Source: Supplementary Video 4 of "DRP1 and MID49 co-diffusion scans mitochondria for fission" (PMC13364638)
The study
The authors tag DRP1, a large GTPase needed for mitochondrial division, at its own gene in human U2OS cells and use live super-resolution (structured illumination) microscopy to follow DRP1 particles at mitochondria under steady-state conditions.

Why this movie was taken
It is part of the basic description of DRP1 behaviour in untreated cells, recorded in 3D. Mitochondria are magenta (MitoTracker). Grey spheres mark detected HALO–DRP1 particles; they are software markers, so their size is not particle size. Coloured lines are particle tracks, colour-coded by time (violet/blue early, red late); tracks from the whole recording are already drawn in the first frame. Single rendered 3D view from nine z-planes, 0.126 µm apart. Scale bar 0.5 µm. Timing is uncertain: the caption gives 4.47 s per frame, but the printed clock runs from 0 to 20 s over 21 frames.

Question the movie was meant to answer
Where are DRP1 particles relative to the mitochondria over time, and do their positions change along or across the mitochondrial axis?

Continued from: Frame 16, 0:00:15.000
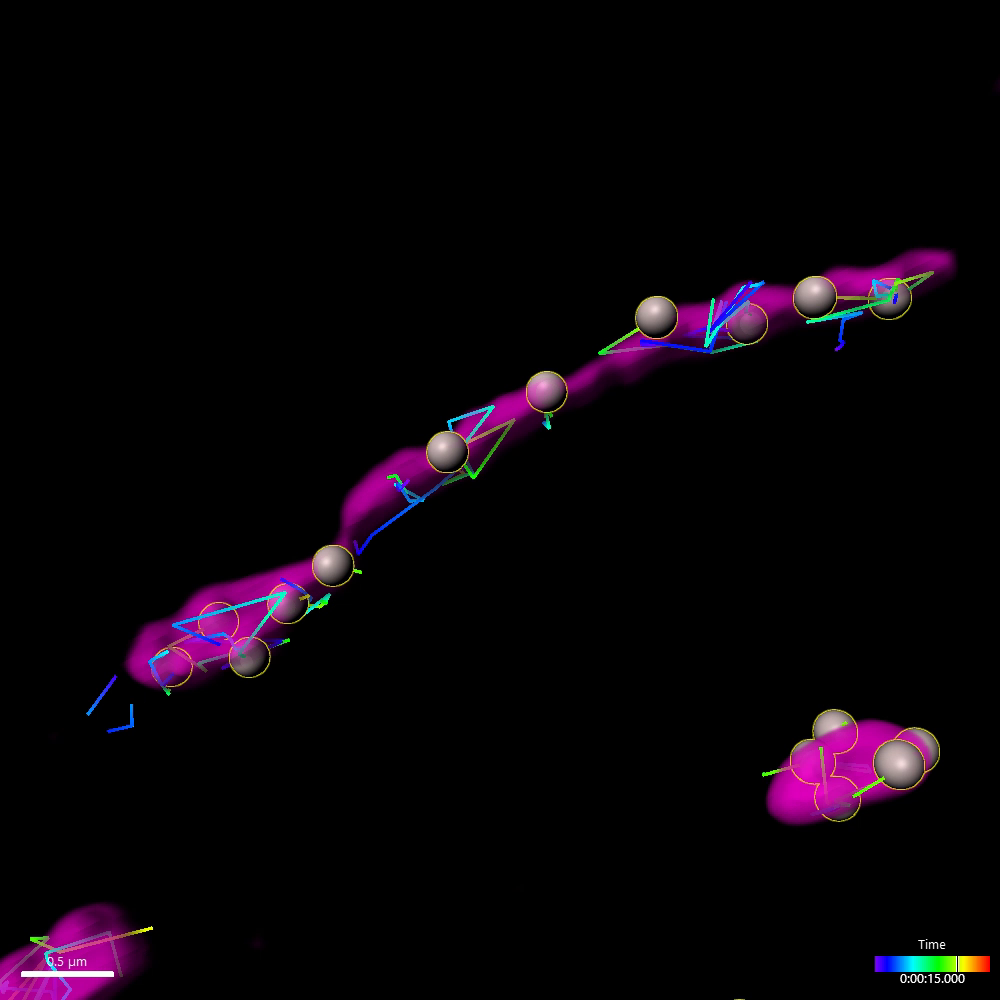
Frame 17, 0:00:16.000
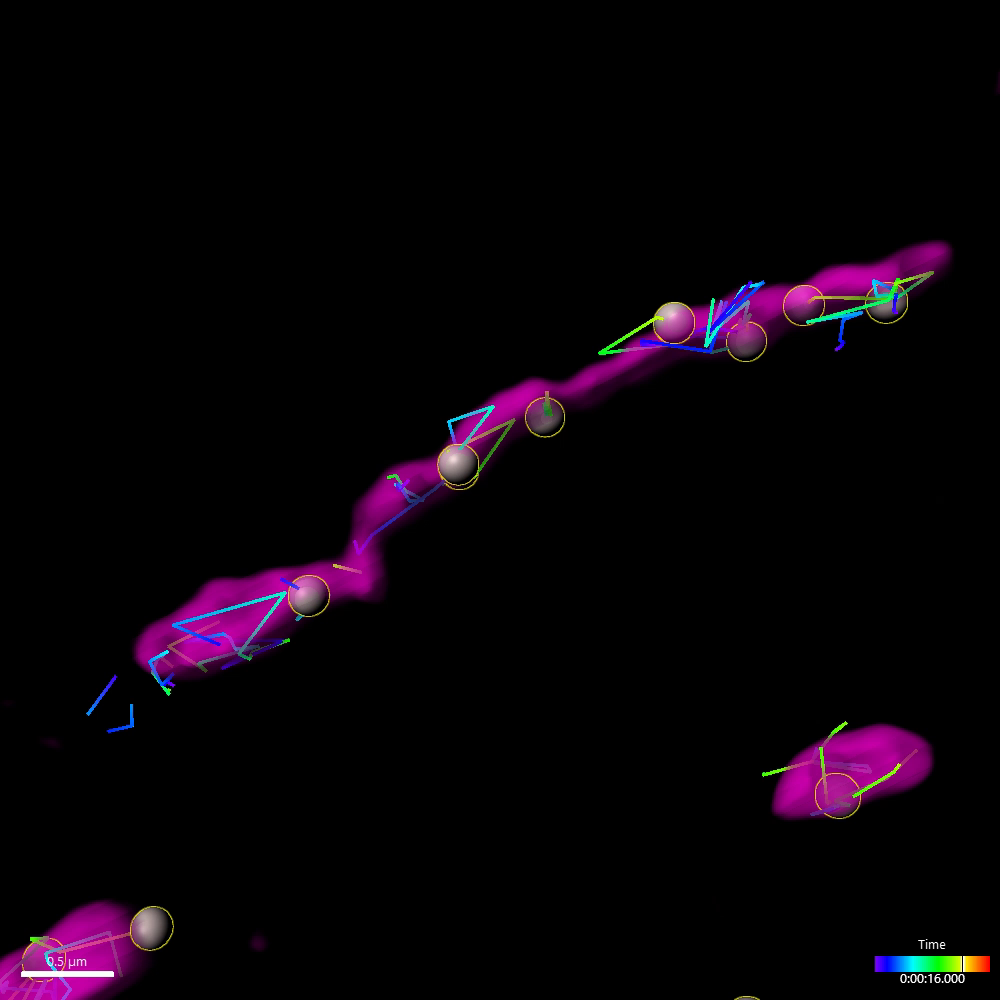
The sharp neck beside the wide near end relaxes instead of dividing, so having DRP1 close to a constriction does not commit it to fission. As the DRP1 marker about 0.15 µm from the neck disappears, the neck widens and matrix signal fills a bulge there. The nearest particle is now about 0.3 µm away. Loss of a subcritical oligomer could let the membrane spring open, but flow or bending of the tubule could equally have reshaped it. The far neck stays thin and continuous without a marker.

Along the far half, all five particles remain while shifting mostly 0.02–0.1 µm. One beside the far neck moves about 0.14 µm across the axis, back to where its earlier track clustered, suggesting exchange between preferred sites on the same tubule.

Markers fall from eleven to eight on the long mitochondrion and from five to one on the short one. However, the far half loses none, a mid-tubule site goes from one to two, and a third mitochondrion gains two, so uniform dimming alone cannot explain the losses; uneven detection or real turnover could.

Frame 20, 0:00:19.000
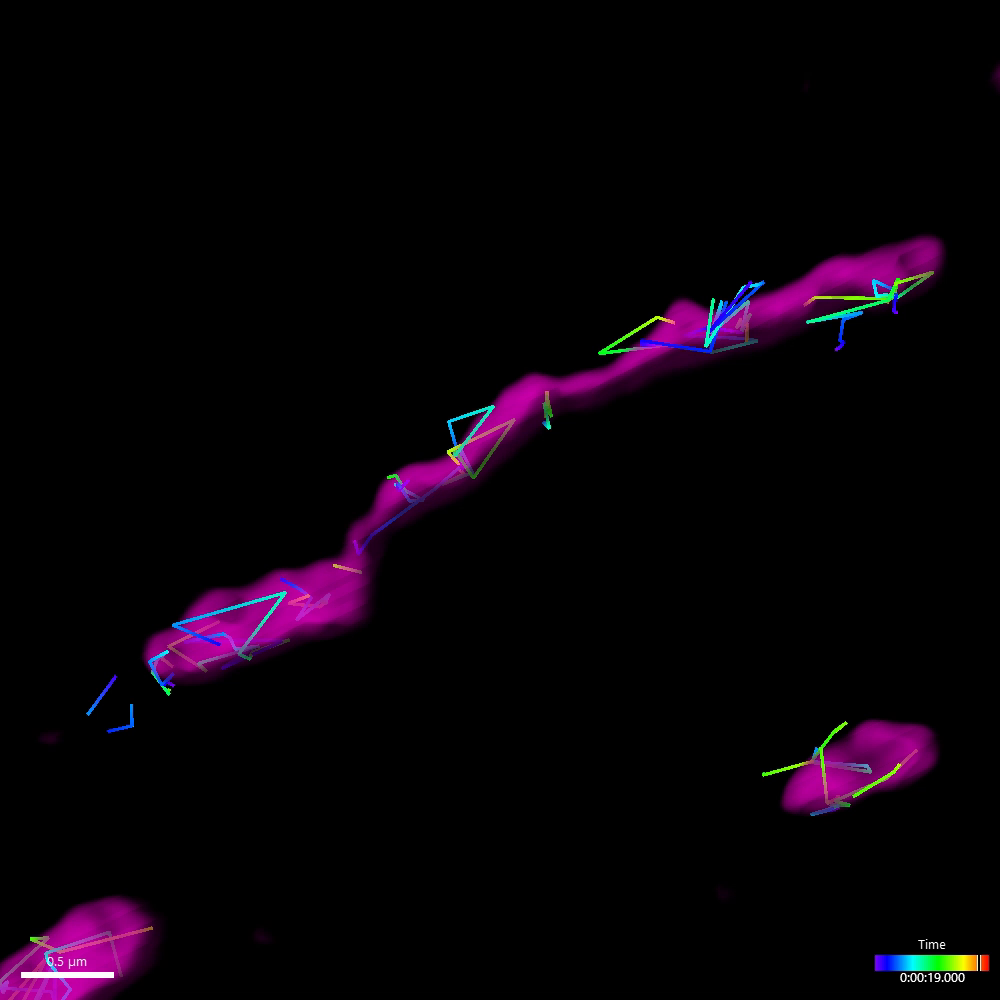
The mitochondrion keeps reshaping its narrow regions without dividing, but DRP1's contribution cannot be judged here. All DRP1 markers disappear together from all three mitochondria and stay absent for three clock steps. Assemblies on separate organelles are unlikely to disassemble in unison, so this is probably a detection or display gap. The latest track segments reach only the colour for about clock 16, the last marked frame, so they do not show whether DRP1 remained.

The bulge beside the near neck flattens into a smooth taper within one clock second, then a broad shoulder returns while the neck itself stays narrow. The previous note's idea that DRP1 loss let the membrane spring open is therefore weaker: this region changes back and forth, and matrix flow, bending or rotation could explain it. MitoTracker signal still runs unbroken through the near neck and the slender far neck, so neither constriction has completed fission.

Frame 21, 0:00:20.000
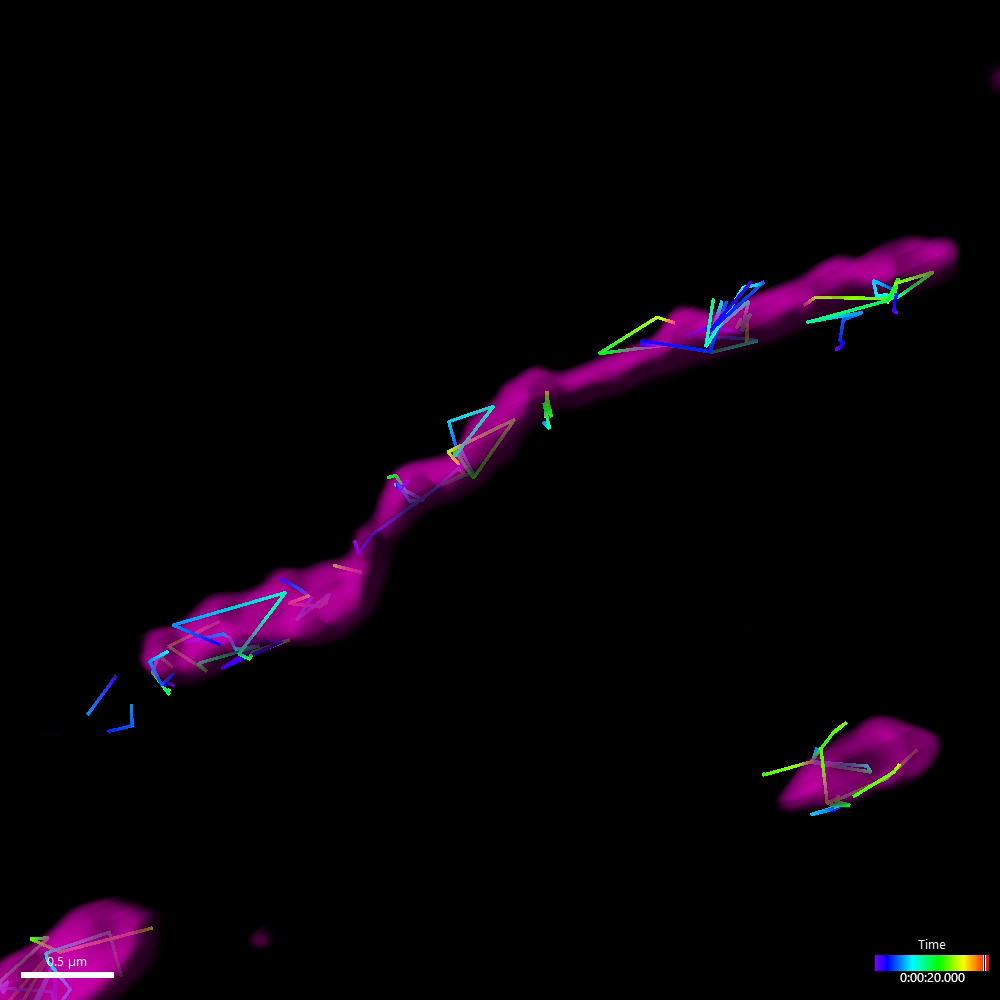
The mitochondrion finishes the recording undivided. MitoTracker signal dims in the near neck and at the junction between the far neck and the neighbouring bulge, but it still bridges both. The shoulder of the wide near end becomes rounder and the far tip lies about 0.08 µm further out, small changes that fit ongoing flexing or matrix movement, or simply frame-to-frame variation.

DRP1 still has no markers on any of the three mitochondria, so its occupancy of these necks at the end is unknown.

Up to that gap, DRP1 mostly revisited sites at the mitochondrial surface, with linked shifts both along and across the axis. Some of those shifts could be exchange or mislinking. Neither DRP1 near a neck nor narrowing itself led to fission here.

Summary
DRP1 is a cytosolic GTPase that adaptors recruit to the mitochondrial outer membrane. In established models its oligomers constrict the tubule, but many assemblies never divide it. Here, endogenous DRP1 occupies several sites on one long mitochondrion and its neighbours from clock 0. Through clock 16, markers turn over around recurring sites, with small displacements and occasional linked steps of 0.3–0.65 µm. Particles switch between edges near the far neck (4–9 s), and one briefly reaches that neck (11 s). The mitochondrion remodels meanwhile: its near end draws in by roughly 0.8 µm, its far tip extends about 0.2 µm while the mid-tubule hardly shifts, and a narrow region beside the near end tightens, relaxes and narrows again (15–20 s). No division is visible, so neither narrowing nor nearby DRP1 was sufficient for fission in this time. That is not surprising: in U2OS cells only a few percent of DRP1 puncta divided a mitochondrion within 10 min, and those that did took about 76 s on average (PMC4755738). DRP1 occupancy is unknown after clock 16, when all markers vanish together, probably a detection or display gap. If frames are 4.47 s apart, the clock counts frames and the recording lasts about 89 s. Sizes use the printed bar; a companion rendering of the same tubule (Supplementary Video 5) gives a length about 1.6 times greater by its own bar, so they are approximate.

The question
The movie answers this partly. Most DRP1 particles lie at or near the mitochondrial edge, on wide regions as well as beside narrow ones (0, 4, 10 and 16 s), consistent with outer-membrane association. Their positions change both along the axis (the linked step onto the far neck, 11 s) and across it (edge switching near that neck, 4–9 s), while others return within 0.02–0.1 µm. The companion view shows the same two behaviours from another side. However, many across-axis moves run in the direction in which the matrix signal itself is stretched, probably the optical axis, so axial error could contribute to them. Continuous sliding or circling is not established: sparse sampling, missed detections and mislinking could turn exchange into apparent movement. Cytosolic particles may have been filtered out, so the degree of mitochondrial enrichment is untested.

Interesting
First, some DRP1 sites stay put while the organelle moves. Just to the near side of the far neck, markers recur from 4 to 16 s within about 0.04 µm sideways but range over about 0.2 µm mainly across the tubule; another mid-tubule site refills repeatedly within about 0.06 µm. The far-end site starts and ends within 0.1 µm although the tip extends about 0.4 µm beyond it, but markers there wander by up to 0.2 µm between and their identity is lost at 5–7 s. External contacts, such as ER, might hold such sites. Moderate confidence in the observation, low in the cause; test by co-imaging ER and outer-membrane landmarks.

Second, the far neck lengthens into a slender, continuous segment by 16–20 s, with little detected DRP1 directly on it. Pulling may thin it independently of DRP1. Moderate confidence in the shape, low in the cause; test with cytoskeletal inhibitors and acute DRP1 depletion.

Third, the short mitochondrion shows a ring-like matrix signal at 2–4 s, and at 8 s its signal halves and splits into two lobes joined by a faint bridge, recovering by 9–10 s. In neurons the inner compartment can constrict reversibly without DRP1 or outer-membrane constriction (PMC5472732); this could be similar, or part of the organelle may have left the imaged depth. Moderate confidence in the observation, low in the cause; test with outer-membrane and matrix labels in faster 3D imaging.

